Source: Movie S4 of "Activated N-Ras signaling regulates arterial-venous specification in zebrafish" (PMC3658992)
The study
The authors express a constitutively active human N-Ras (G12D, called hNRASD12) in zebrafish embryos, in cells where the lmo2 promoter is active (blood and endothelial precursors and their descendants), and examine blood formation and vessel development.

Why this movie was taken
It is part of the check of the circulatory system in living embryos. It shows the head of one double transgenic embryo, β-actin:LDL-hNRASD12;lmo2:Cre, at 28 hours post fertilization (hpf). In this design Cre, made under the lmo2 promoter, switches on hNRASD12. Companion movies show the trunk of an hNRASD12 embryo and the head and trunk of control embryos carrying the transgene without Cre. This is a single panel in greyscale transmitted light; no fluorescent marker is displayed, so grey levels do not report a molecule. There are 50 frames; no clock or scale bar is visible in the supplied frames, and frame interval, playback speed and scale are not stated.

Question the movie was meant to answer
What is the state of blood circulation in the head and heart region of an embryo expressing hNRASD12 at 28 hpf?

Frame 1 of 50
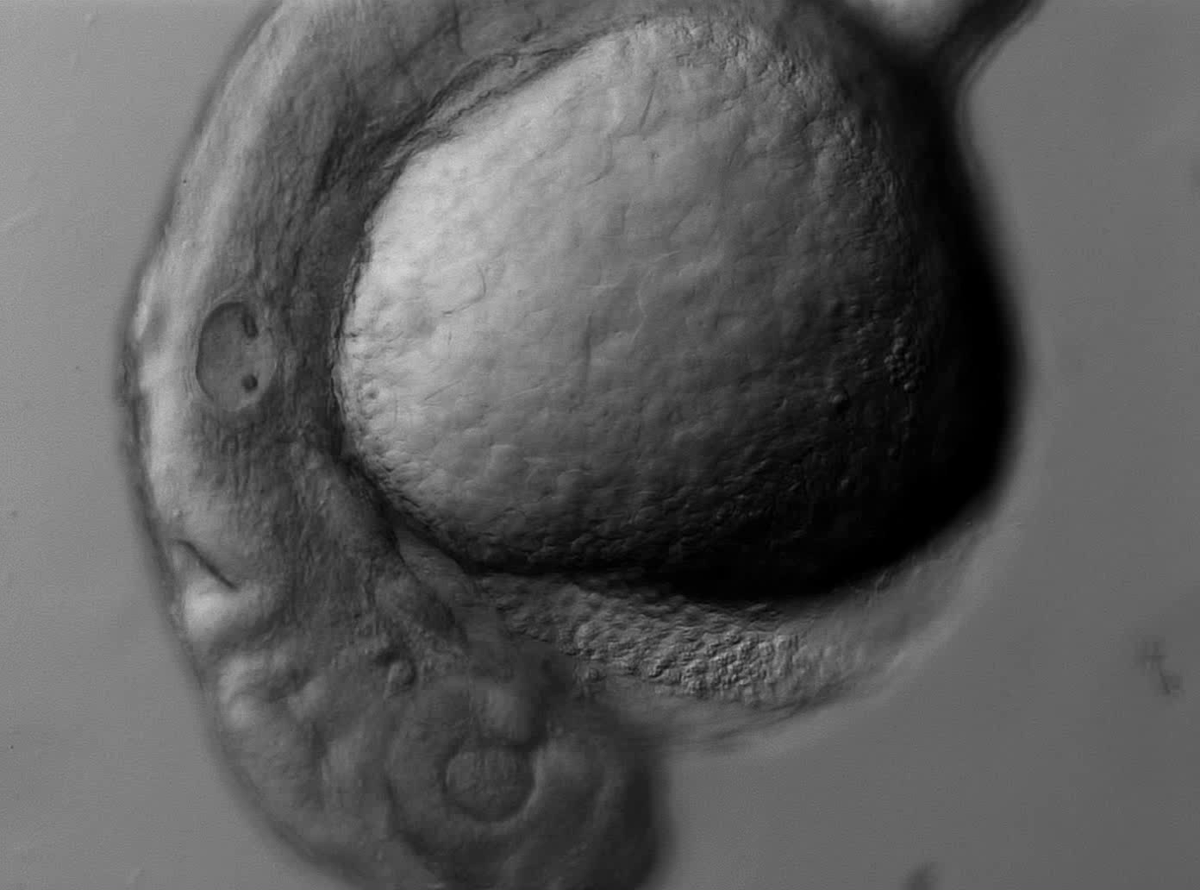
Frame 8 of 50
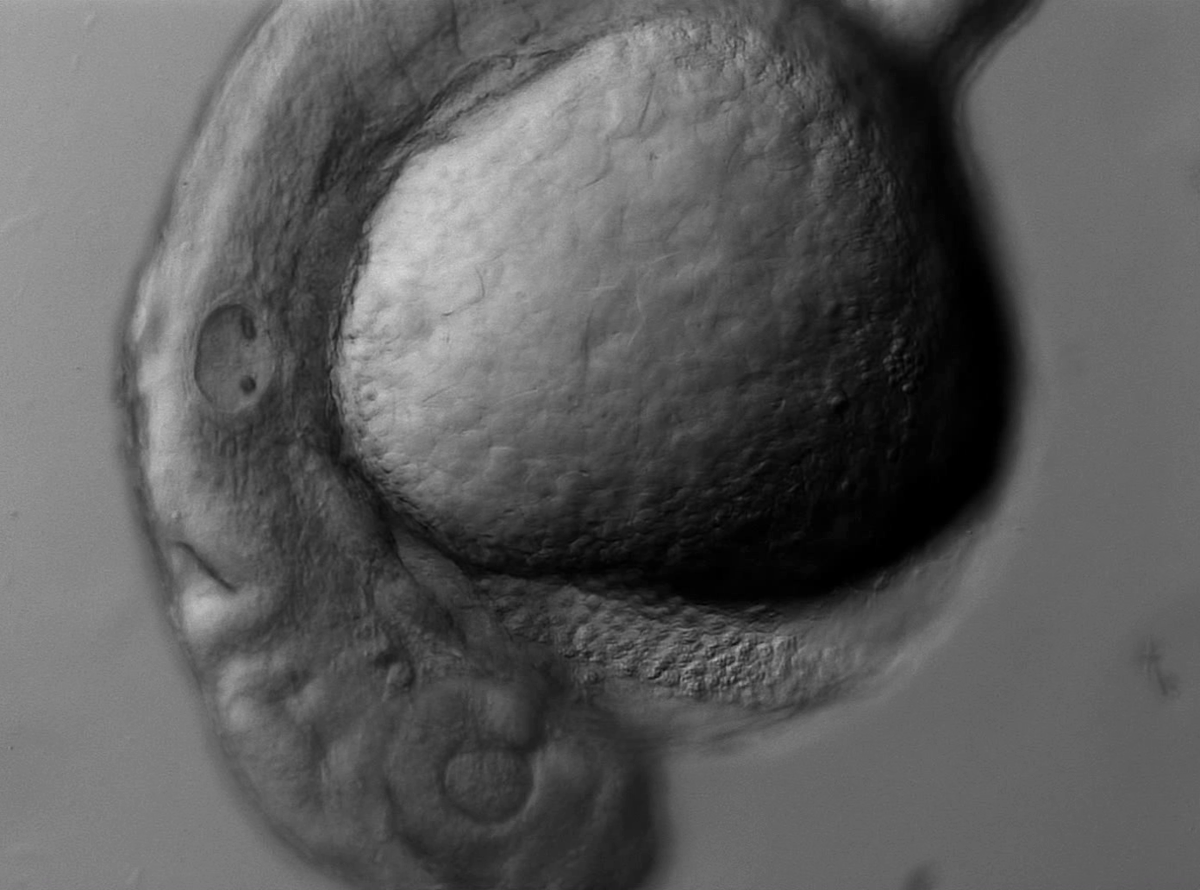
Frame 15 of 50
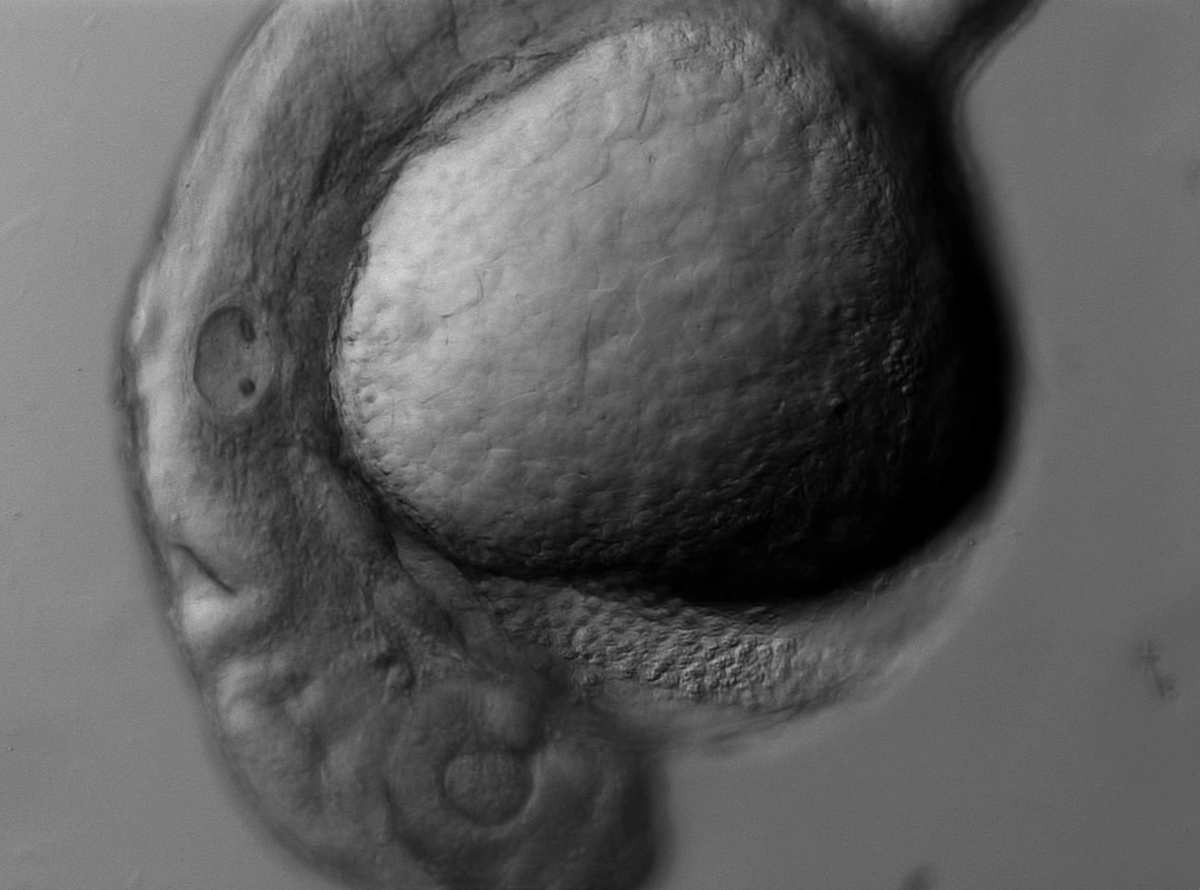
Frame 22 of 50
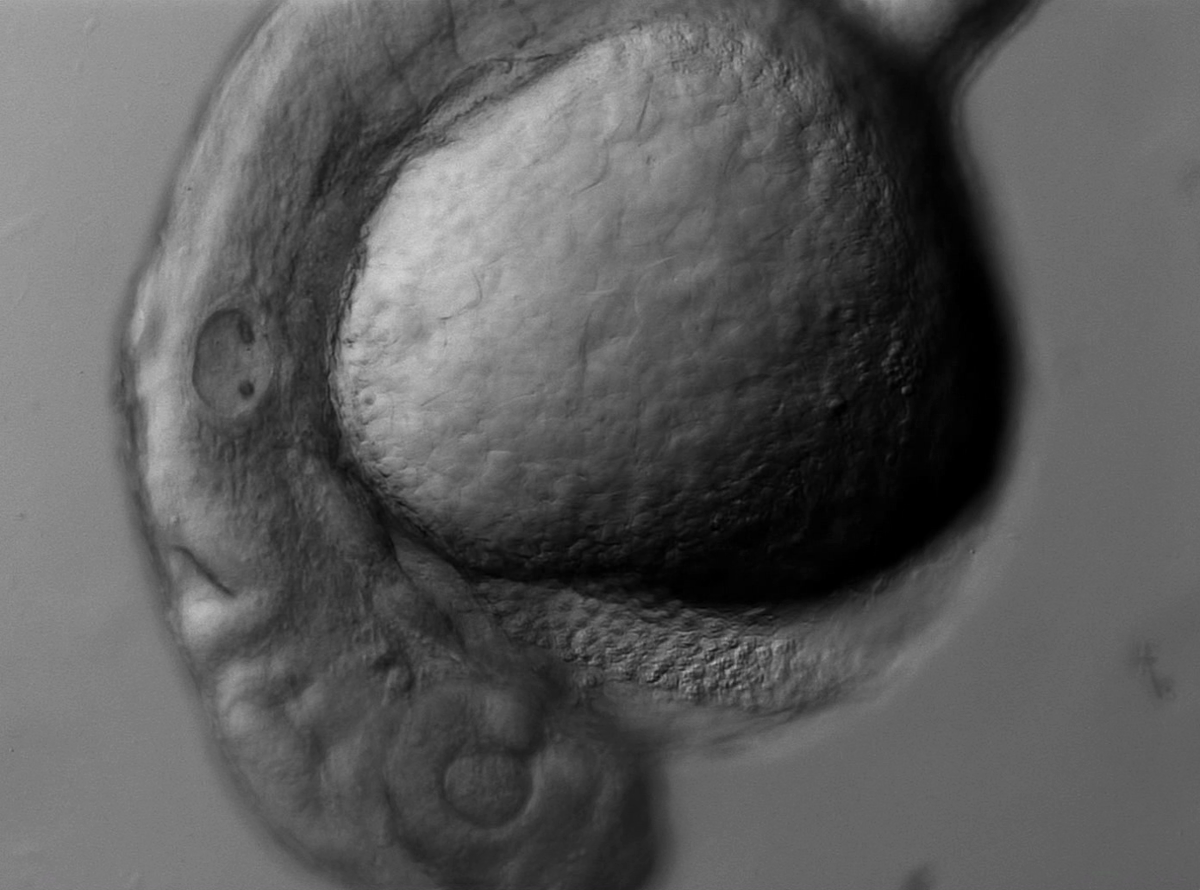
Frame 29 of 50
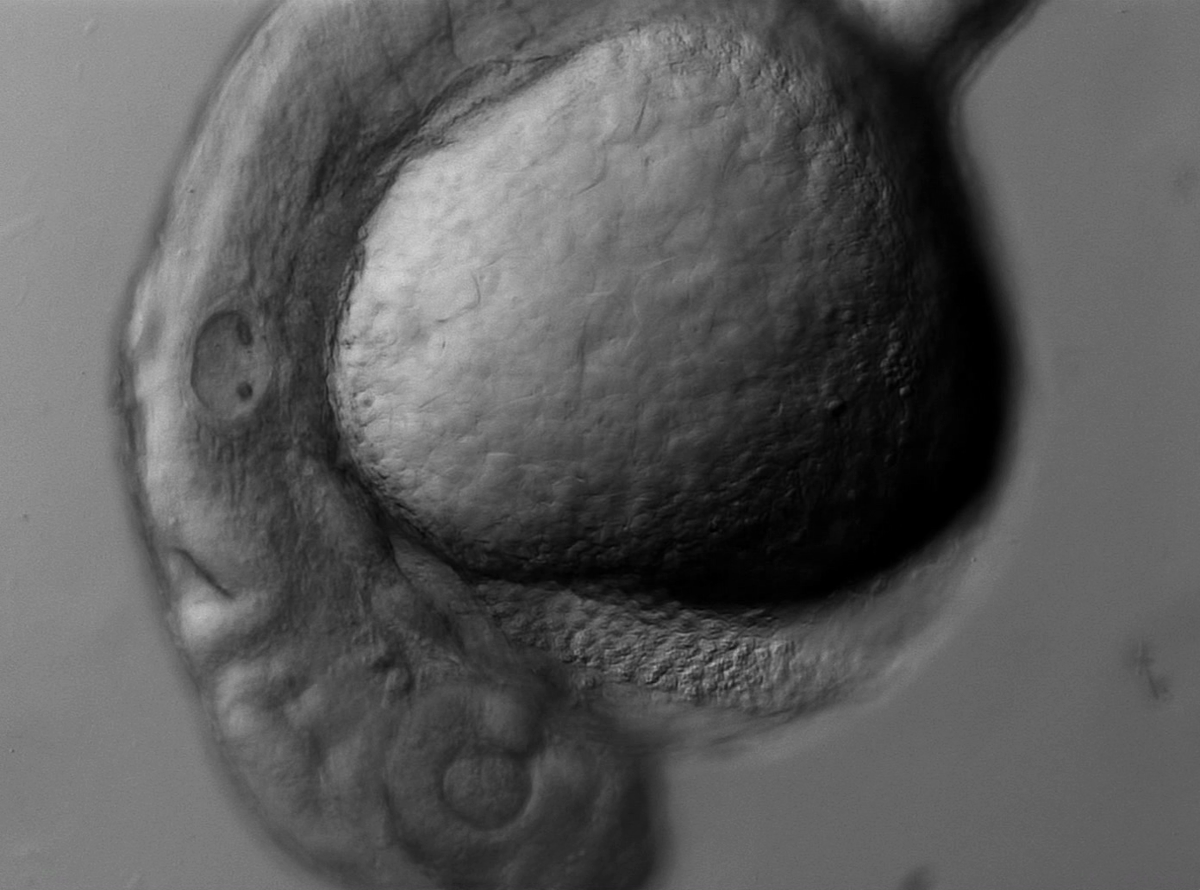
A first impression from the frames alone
Heart beats rhythmically with no visible blood-cell traffic. Seen: the wedge contracts at about frames 9, 17, 24, 32, 39 and 47, while yolk texture and the strip beside the ear keep their pattern. Established: lmo2-lineage cells include blood and endothelium, whereas most heart muscle arises elsewhere. Inference: pacemaking and contraction are separated from delivery of cells, through held-back or scarce blood, a discontinuous vessel path, or weak stroke. Plasma could still be moving unseen. The lack of flow answers the movie's question. The cell-free but beating loop, and whether plasma moves in it, are what remain open.

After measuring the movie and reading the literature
Heart beats, but blood cells sit jammed
In one zebrafish embryo with overactive Ras in its blood and vessel cells, the heart beats steadily while 35 of 35 tracked cell-like bodies packed beside it stay put, so blood appears stalled rather than missing, as the authors already reported.

The negative needs its limit first. Outside the wedge, I can exclude flow as strong as in the control, not faint or slow cells: artificial moving blobs were detected in only 1 of 6 settings. Plasma cannot be seen here at all.

Within that limit, the first reader saw correctly that the heart beats and no cell traffic is visible. The claim of a cell-free loop is wrong, and the source paper already reports the rest.

After drift removal, motion concentrates where head meets yolk. All 6 of 6 dips listed by the reader are there, 7.4 frames apart, and the rhythm is absent from yolk and background. Without a clock there is no heart rate.

The wedge is filled with rounded, cell-sized bodies. I tracked 35, and 35 of 35 stayed in place, moving at most 1.3 px. In the control inflow wedge only 7 of 44 did. In the beating zone 14 of 17 stayed; three did not match, so a few moving cells there remain possible. Over head, ear strip and yolk, no tile passes the flow threshold, while many do in the control. The mutant trunk is static and the control trunk vein moves, though the measure missed the control aorta.

Fig 4D, apparently this embryo, marks the same mass as accumulated blood cells. It lies beside the strongest motion, where blood enters the control heart, so it may be in the venous inlet rather than a chamber; that is inferred from position.

The cause is not tested in this movie. The paper tests it in groups: no circulation in nearly all of 121 embryos, largely restored by knocking down the transgene; arterial markers reduced in 42/42 and 39/39, venous markers expanded in 45/45 and 53/53 embryos; one trunk tube instead of two; primitive blood markers close to control, slightly under at 22 hpf. Beads injected at the heart inlet spread only slowly and passively, and heart rate was slightly slow. I know the last two from text only, because Additional file 5 was not available.

Of the reader's three mechanisms, held-back blood and a broken vessel path are supported, scarce blood is contradicted, and weak stroke remains possible. Flow loss with a beating heart is also known from virus-infected larvae. What is new is only a count in one embryo, so interest is low.

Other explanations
1. Scarce blood or empty loop (about 2%): against, the packed bodies and primitive blood markers close to control in Fig 2. For, weakly: gata1, globin and lmo2 bars at 22 hpf sit somewhat under 1; the authors call this not significant.
2. Weak stroke as a contributor, not exclusive (about 15%): for, wall displacement is only about 1-2 px; against, regular beat and near-normal rate. Stroke volume not measured.
3. Slow or faint residual traffic (about 15%): for, 3 of 17 unmatched bodies and the failed injections; against, 35 of 35 static packed bodies and 0 tiles above threshold.
4. Fast flow hidden by frame rate (about 1%): the control shows flow by the same measure, assuming equal frame interval.
5. Beat is drift or codec artefact (<1%): periodic with a harmonic, absent in yolk and background.
6. Cells lie in the venous inlet rather than a heart chamber (about 60%, inferred from position; no depth or marker): refines the authors' label only.

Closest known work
Nearest: PMC3658992, the source, opened: same movie, same finding, plus bead test and heart rate. Left as new: only counts for this embryo (35 of 35 static bodies, 7.4-frame beat). PMC3033377, opened: virus-infected zebrafish larvae lose flow while the heart still beats, more weakly; same dissociation, different cause and stage. PMC10243805, opened in passages: activating KRAS in zebrafish venous/lymphatic endothelium gives lymphatic dysplasia and oedema; circulation not the readout there. PMC5607254, search result only: mouse mutants without flow have abnormal artery-vein identity.

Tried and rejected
Raw variance maps: dominated by drift. Patch tracking: saw-tooth pixel locking. Control heart rate: moving cells swamp its spectrum, no rate comparison claimed. Whole-box correlation for thin vessels: missed the control aorta, so replaced by tiles and body tracking. Synthetic injection: detected in 1 of 6 settings, so the negative outside the wedge was narrowed. Searches in checks gave nothing closer than the source.

